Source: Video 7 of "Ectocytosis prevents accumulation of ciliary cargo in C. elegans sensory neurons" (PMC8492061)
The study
The authors film fluorescently tagged membrane proteins in the cilia of sensory neurons in the worm's head, and ask whether and where ciliary material leaves the neuron, in normal animals and in cilia trafficking mutants.

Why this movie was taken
BBS-8 is a BBSome subunit needed to retrieve receptors from cilia. Four bbs-8(nx77) mutants, one per panel (2 x 2), carry the salt receptor GCY-22 tagged with GFP at its own gene (green), which marks the cilium of one neuron, ASER. Day 1 adults were immobilised with 10 mM tetramisole and imaged by confocal microscopy in a single focal plane. The head tip points left. White brackets labelled "Cilum" mark the cilium; orange arrowheads mark its tip. The faint magenta and grey signals are not explained in the caption. Each panel has its own clock, with frames 2 or 5 s apart; recordings differ in length (final clocks 38, 280, 78 and 148 s). Scale bar 5 µm.

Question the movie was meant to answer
In the absence of BBS-8, what happens over time to GCY-22-GFP in and around the ASER cilium?

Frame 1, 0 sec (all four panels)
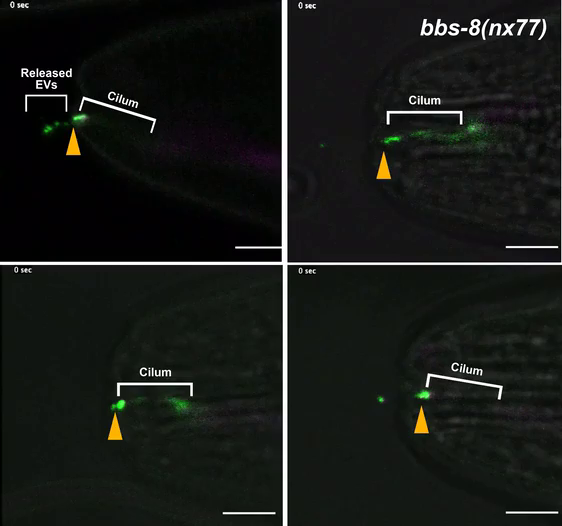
ASER is a salt-sensing amphid neuron whose dendrite ends near the nose in a single cilium, which reaches the outside through a pore formed by glia. GCY-22, its receptor guanylyl cyclase, enters at the ciliary base and is carried along the axoneme by intraflagellar transport. Normally the BBSome helps couple receptors to the returning trains. Without BBS-8, delivery should continue while retrieval fails, so the experiment asks whether surplus receptor stays put, spreads, or leaves the neuron in extracellular vesicles (EVs).

At time zero GCY-22-GFP is already concentrated at the ciliary tip in all four mutants, as expected if retrieval is impaired, although there is no wild type here for comparison. The second and third animals also hold a diffuse pool around the ciliary base, with fainter receptor along the shaft between; in the other two the shaft and base are nearly dark, perhaps because they lie outside the single focal plane. Receptor has also left at least one cilium: a string of puncta, labelled as released EVs, lies beyond the nose of the first worm. Single puncta ahead of the second and fourth are probably EVs too. In the third, a small lobe on the tip could be a forming bud, but one frame cannot show whether it will detach.

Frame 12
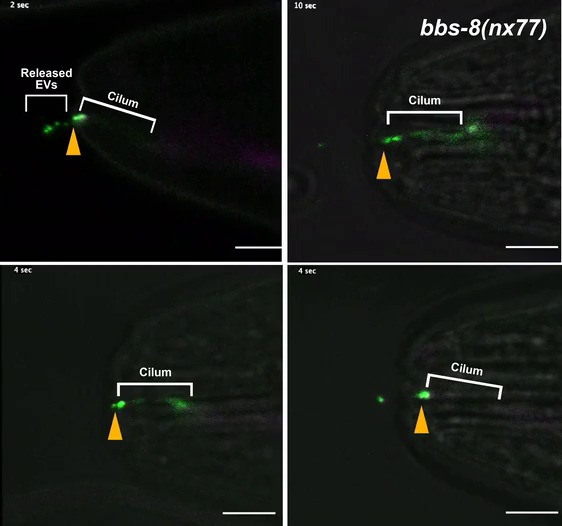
No cilium visibly sheds a vesicle over these 2 to 10 s, and receptor stays concentrated at the tip in all four mutants. In the animal with the lobed tip, the main GCY-22-GFP mass shrinks over 4 s, but its lobe and its basal pool dim in the same step. A change shared by both ends of the cilium is more likely a small focus shift than receptor moving between tip compartments. The lobe stays attached or touching. In the animal followed for 10 s, the elongated tip pool now looks like two adjoining puncta, perhaps membrane beginning to bulge.

The puncta beyond the noses barely move. A free vesicle of about 100 nm in water would diffuse micrometres within seconds, so these are probably stuck to a surface or to one another, or held in viscous material. The basal pools persist, and no receptor is seen streaming back from the tip, though this sampling could miss IFT.

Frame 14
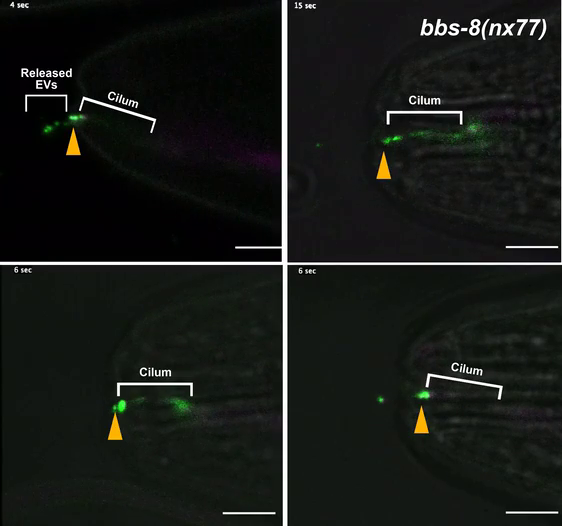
The first cilium is pushing receptor-bearing membrane outward at its tip. Within 2 s about a third of the GCY-22-GFP in its tip pool shifts roughly half a micrometre away from the nose, so the pool now shows a bright distal part and a dimmer proximal part, still joined. The older EVs ahead of it hold position, so the whole worm has not moved. This looks like a membrane bulge growing or sliding forward, perhaps towards release, but nothing has separated.

In the animal with the lobed tip, the main mass and the basal pool both brighten again, which fits a brief focus change. The lobe is still attached or touching and no larger, so it could be a bud with a narrow neck, or a vesicle already released but stuck to the tip. The two-part tip in the animal at 15 s also persists. The released puncta barely move, which still fits tethering or confinement.

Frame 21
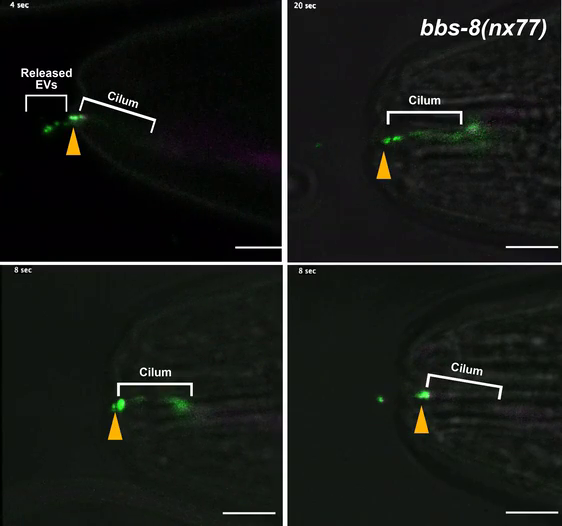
No cilium releases a vesicle in this step, which is only 2 to 5 s, and the animal with the string of EVs has no new time point. The lobe ahead of the tip in the third animal is slightly more distinct at 8 s, while GCY-22-GFP in the main mass is about as concentrated as before. That would fit a bud slowly taking in receptor, but the gain is small enough to be a focus change, and the two remain in contact.

The two-part tip in the animal now at 20 s also persists, so these are stable receptor-rich domains rather than vesicles caught in the act of pinching off. The lone punctum ahead of that worm keeps its brightness and hardly moves, although it has crept about 0.4 µm outward since the start. The one ahead of the fourth worm stays put. If these cilia shed EVs, they do so less often than every few seconds.

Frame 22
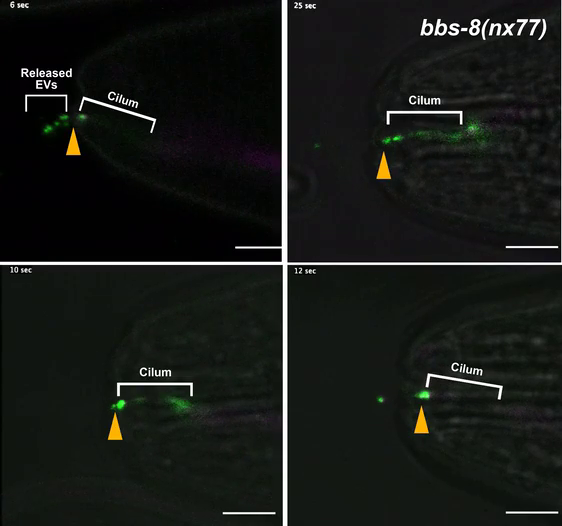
One ASER cilium now appears to shed an extracellular vesicle. In the animal with the EV string, the tip pool splits within 2 s: its distal GCY-22-GFP moves about 1 µm away from the nose and joins the near end of the string, while a dimmer pool stays at the tip with a dark gap between. The older EVs and the remaining tip pool hold position, so this is not movement of the whole worm or a focus shift. It supports the earlier idea that the adjoining puncta were separate membrane bulges. Membrane scission could have happened earlier, with the vesicle stuck until now, and a tether too thin to see could remain.

Receptor that is not retrieved can thus leave with tip membrane, which probably relieves the accumulation. The new EV stops beside the others, consistent with a sticky or confined space outside the pore.

The other three release nothing visible. The lobed tip's main mass shrinks again, repeating its earlier fluctuation, so I would not read this as loss.

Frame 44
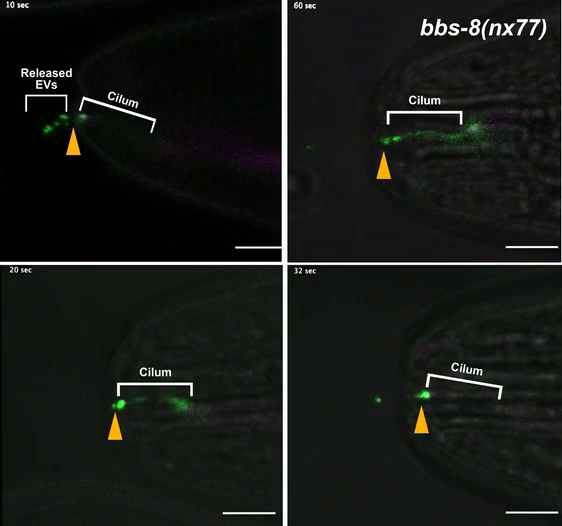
The EV that appeared to leave the first cilium stays out: over the next 4 s it keeps its place at the near end of the string, the gap behind it stays dark, and the dim GCY-22-GFP left at the tip does not visibly refill. This favours lasting separation over a brief stretch, though a thin tether is still possible.

The lone EV ahead of the second animal drifts slowly and fairly steadily away from the nose, about 0.8 µm in 35 s, while its cilium holds still. That confirms the EV is not attached to the tip, yet it moves far less than a free vesicle in water, so it is probably carried in viscous material. The EV in the fourth animal drifts less, in the same direction.

Without BBS-8, the two-part tip and the basal pool persist for 35 s, so release is intermittent. The lobe in the third animal remains attached or touching. In the fourth, faint receptor now extends ahead of the tip pool, perhaps an early membrane protrusion.

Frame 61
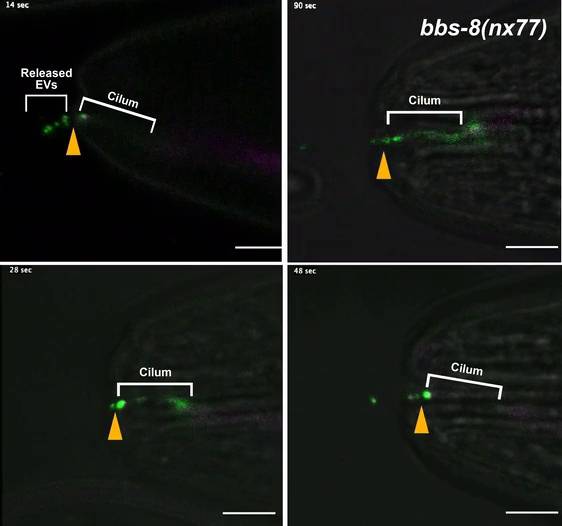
Two more cilia now push receptor-bearing membrane forward from their tips. In the second animal the two-part tip holds until about 75 s. By 85 s a GCY-22-GFP punctum lies about 1.2 µm ahead of the distal tip domain, with fainter receptor between, and that domain loses about a fifth of its signal in the same step, as if it had supplied the new membrane. The tip domains and the basal pool stay put, so the cilium has not simply shifted. In the fourth, the faint protrusion seen earlier becomes distinct by 40 s: dim puncta lie ahead of a tip pool that has rounded up. It then persists, which argues against flicker.

Tip membrane is probably stretching into a beaded extension whose beads could become EVs, but neither case shows clear detachment. Vesicles already released and lined up in the pore would look similar.

In the third animal the lobe steps about 0.2 µm away from the main mass at 26 s and a darker gap opens between them, so its neck has probably narrowed, but they still nearly touch. In the first, the shed EV remains out and by 14 s has settled against a small neighbouring one. The lone EVs keep drifting slowly outward, and the basal pools persist, so what is lost has not visibly emptied them.

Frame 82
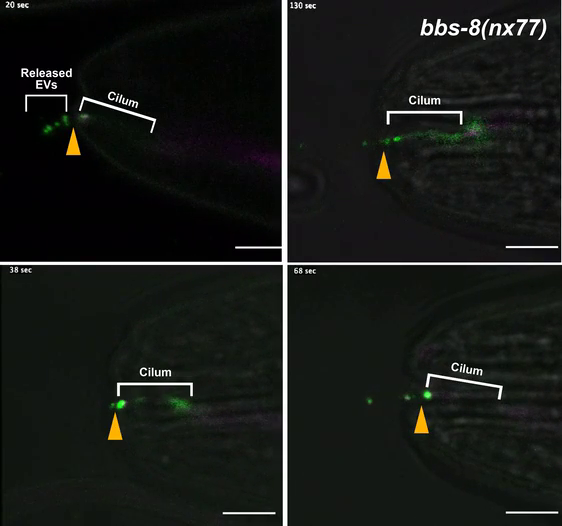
Two more ASER cilia now appear to lose tip membrane as EVs. In the second animal the beaded extension breaks up between about 100 and 130 s: its leading GCY-22-GFP punctum moves about 0.6 µm farther from the nose and a dark gap opens behind it, while the two-part tip holds position. In the fourth, the dim puncta ahead of the tip resolve by about 56 s into a compact, brighter spot nearly 2 µm from the rounded tip, with a fainter bead trailing about 0.6 µm behind it and little signal elsewhere in the gap.

This supports the extension-then-beading idea, with bead necks probably thinning until they sever. A tether with too little receptor to see, or earlier scission followed by drift, remains possible. The second animal's punctum moves outward slowly, at a pace close to the fourth's lone EV, which suggests passive carriage in viscous material rather than ejection.

Both tips keep receptor, so each release removes only part of the pool. The third animal's lobe stays in contact, and the first's EVs stay put.

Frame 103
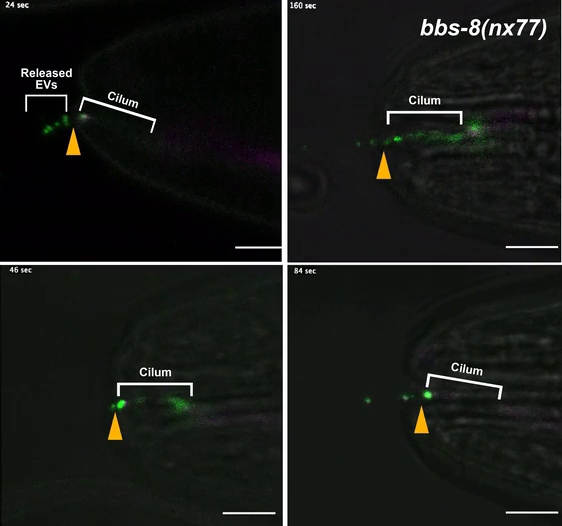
The second animal's cilium appears to put a second receptor-bearing vesicle into line behind its first. By about 145 s a new GCY-22-GFP punctum sits in the gap that opened ahead of the tip, and by 160 s it is more than 1 µm clear of the distal tip domain, which dims but remains. The new punctum and the leading one then move outward together by roughly 0.3 µm in 15 s, with their spacing roughly kept. They may share slow drift in viscous material or still be strung on a thread of membrane too thin to see, so scission is not proven. The far, faint EV no longer advances, so any flow may weaken away from the pore. Repeated shedding from one tip suggests that receptor reaching it, probably by continuing IFT, can supply successive buds.

In the fourth animal both outer puncta creep outward slightly, and the fainter bead still trails the nearer one at the same spacing, as if the two were linked or carried together. The lobe in the third animal still touches its tip, and the first animal is unchanged.

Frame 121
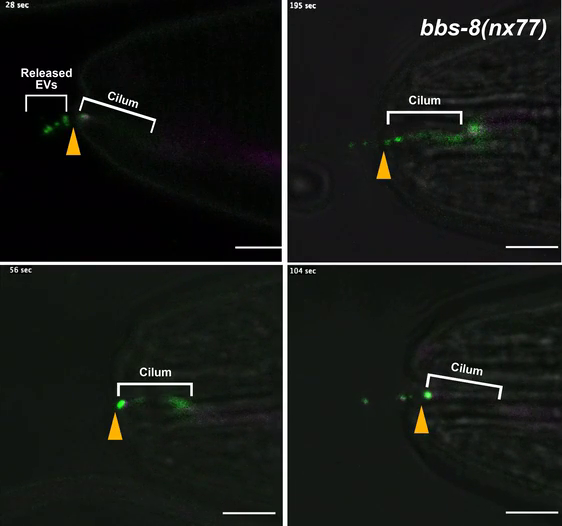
The third animal's lobe, present since the start, disappears between 54 and 56 s, so its cilium may have just released an EV. GCY-22-GFP is still concentrated in the main tip mass, which holds position. After scission a small vesicle could diffuse out of the thin focal plane within 2 s, faster than the EVs held elsewhere. The main mass does not brighten as the lobe goes, which makes fusion back into the tip less likely, and the basal pool hardly changes, which argues against a focus jump. But no punctum is caught leaving and the lobe alone could have tilted out of focus, so this is a probable loss.

In the second animal the two shed puncta move about 0.7 µm farther out in 35 s, their spacing unchanged, while the tip domains stay behind and the gap widens to about 2 µm. That steady 0.02 µm/s, unchanged from before, fits slow shared carriage and makes a short tether to the tip less likely, though the puncta may still be linked to each other. The fourth animal's puncta creep outward more slowly. The first animal's EVs do not move, and its tip shows no clear refilling.

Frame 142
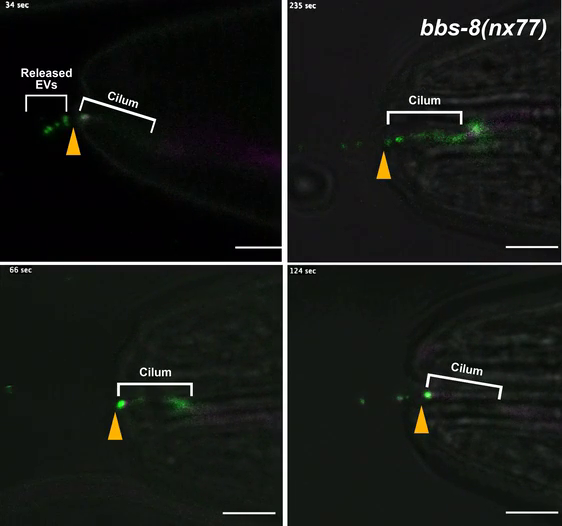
The third animal's cilium very probably did release its lobe as a free EV. A GCY-22-GFP punctum appears at 58 s, roughly 5 µm ahead of and to one side of the tip, 2 to 4 s after the lobe vanished, and no such particle was seen there earlier. It then hops about 1 to 4 µm per 2 s, steps partly back toward the worm at 64 s, and reaches the far edge of the field by 66 s. Reversals and smeared outlines suggest Brownian motion rather than ejection, at about the speed expected of a small vesicle in watery fluid. I cannot exclude an unrelated EV drifting into the plane, because the departure itself was not caught. The tip keeps its bright receptor pool.

In contrast, the second animal's paired puncta creep another 0.6 to 0.8 µm outward in 40 s with little change in spacing, and the fourth's move more slowly. EVs elsewhere therefore seem held by viscous material or threads, not set apart by size alone. The head outlines of these two worms have meanwhile slipped about 1.5 and 0.7 µm the opposite way since the start, their cilia only about 0.3 µm, so slow creep of the preparation may contribute to the drift alongside any flow of secretion. The first animal is unchanged.

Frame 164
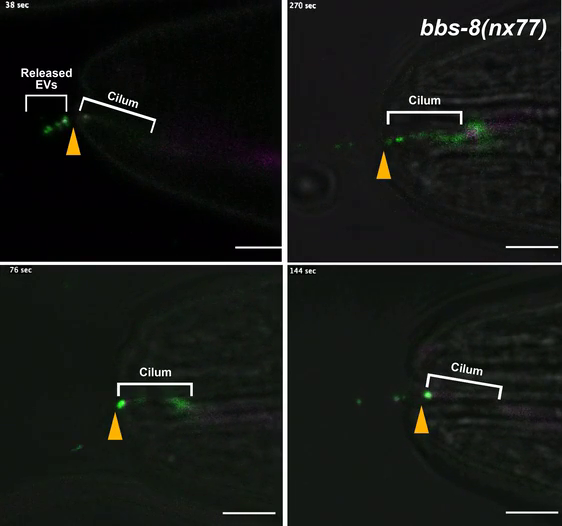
The first animal's tip loses most of what it still held. Between 34 and 38 s the remaining tip spot dims sharply, and a compact spot carrying the unexplained grey signal appears about 2 µm away, on the EV released earlier. GCY-22-GFP there rises only slightly, so this may be a second vesicle with little receptor, or other material leaving the pore; the crossing is not caught.

The vesicle probably shed by the third animal's cilium is diffusing freely in the surrounding fluid. Its GCY-22-GFP punctum turns back from the far edge of the field, covers about 2.5 and then almost 7 µm in successive 2 s steps, and vanishes at 72 s, presumably leaving the focal plane. A faint speck within about 3 µm of the tip at 74 s and a streaked punctum about 5 µm away at 76 s are probably the same EV, although the gap leaves its identity uncertain. Random turns and steps this size fit Brownian motion of a roughly 100 nm particle, with no sign of a tether or directed flow.

The fourth animal's puncta creep outward together by 0.2 to 0.4 µm in 20 s, and the second's pair by 0.5 to 0.8 µm in 35 s, so those EVs are still held or slowly carried. No other cilium visibly releases anything.

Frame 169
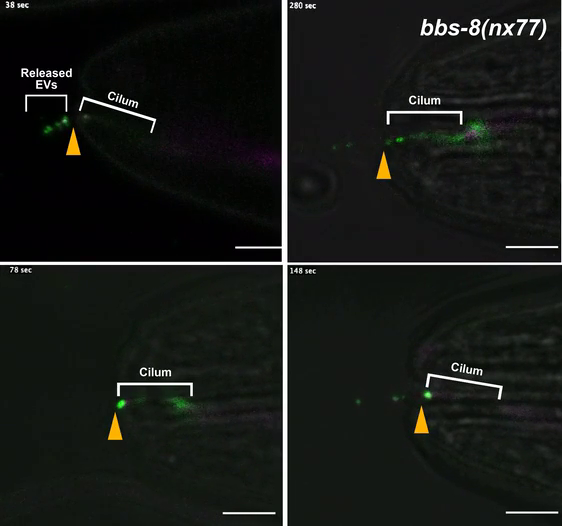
Nothing new leaves a cilium in these last seconds, but receptor already shed keeps moving away from ASER. The streaked EV near the third animal is gone 2 s later, as expected for a vesicle diffusing out of a thin focal plane. The second animal's pair creeps another 0.3 to 0.4 µm outward in 10 s, so it is still held or slowly carried, and the faint EV farthest from its nose is no longer visible. The fourth animal's puncta barely move in 4 s, and the first recording has ended.

Across the movie, cilia without BBS-8 keep GCY-22-GFP at their tips and intermittently lose some in membrane: apparent separation in three animals and probable release in the fourth. Tip pools persist in three animals but weaken, the second's distal domain by about 70% and the fourth's tip by nearly half. The fourth's lone EV, which cannot lose receptor to shedding, fades as much, so bleaching or focus explains part of this. The second's basal pool does not fade. The first cilium's tip is nearly empty. Shedding probably disposes of receptor that cannot be retrieved, but with no wild type here, the movie cannot show that losing BBS-8 causes or increases it.

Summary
ASER's cilium takes in GCY-22 at its base, and IFT carries the receptor to the tip. Retrieval normally depends partly on the BBSome. In these four bbs-8 mutants the tip is rich in GCY-22-GFP from 0 s, two animals also keep a basal pool, and receptor-bearing tip membrane is lost intermittently.

- In the first animal the tip pool shifts forward between 2 and 4 s and splits by 6 s, its distal part joining EVs already outside. Between 34 and 38 s most of the remaining tip spot goes, and a spot with unexplained grey signal and little added receptor appears on the shed EV.
- In the second, a beaded extension forms by 85 s while the distal tip domain dims. Its leading punctum separates between about 100 and 130 s, and a second follows by 160 s.
- In the third, a lobe present from the start steps outward at 26 s and vanishes between 54 and 56 s; a freely diffusing punctum appears at 58 s.
- In the fourth, a protrusion distinct by 40 s becomes a separate punctum with a fainter trailing bead by 56 s.

The tips of the second, third and fourth keep receptor but weaken, partly through bleaching or focus. Most shed puncta creep slowly or stay put. Shedding probably disposes of receptor that is not retrieved, though scission itself is never resolved.

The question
Without BBS-8, GCY-22-GFP stays concentrated at the ciliary tip, and some also stays around the base in two animals. Over seconds to minutes, some tip receptor leaves in membrane that becomes EVs. The movie answers this clearly as description: compare the first animal at 2, 4 and 14 s, the second at 75, 90 and 195 s, the third at 24, 28 and 56 s, and the fourth at 8, 48 and 104 s. The third animal's release is inferred, because its departure was not caught, and fine tethers could persist in the others. The movie only partly explains BBS-8's role. Without wild type or rescue, it cannot show that losing BBS-8 causes the accumulation or raises the shedding rate. Electron microscopy found ectopic EVs in the amphid lumen of bbs-8 males, where they are normally rare or absent (PMC7043889), so a causal role is plausible. Another movie of this study, with no mutation stated, shows GCY-22 leaving ASER's base as large fragments over minutes, so shedding as such need not require BBSome loss. A single focal plane also prevents a full receptor budget.

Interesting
1. Shed EVs move in two ways. Puncta creep outward at about 0.02 µm/s in the second animal and 0.01 to 0.02 µm/s in the fourth, with little change in spacing, whereas the third animal's probable EV hops micrometres in 2 s. Viscous pore secretions or membrane threads may hold some EVs; bbs-8 hermaphrodites have swollen, matrix-filled amphid pockets (PMC7043889). The fourth animal's lone EV starts to creep at about 20 s, close to when the head outline begins to slip the other way, so creep of the preparation may add to any flow. The contrast is clear, the cause uncertain. Test: label membrane and glial matrix, add tracer beads, and cut suspected threads with a laser.

2. The second and fourth cilia extend beaded membrane before puncta separate, which suggests tubulation followed by neck scission. In cultured cells, BBSome loss triggers actin-dependent shedding from cilia (PMC11724091). I am moderately confident, since EVs already lined up in the pore would look similar. Test: fast volumetric imaging with a membrane marker, correlative electron microscopy, and actin perturbation in ASER.

3. The amount lost varies: the first tip loses most of its visible pool within seconds, while the second sheds twice, its distal domain losing about 70% of its signal over the movie and its proximal domain about a third. Continuing delivery or a retained, immobile fraction could explain this. Confidence is low, because bleaching and focus affect brightness. Test: photobleach or photoconvert the tip pool, follow it in three dimensions, and compare with wild type and rescued animals.

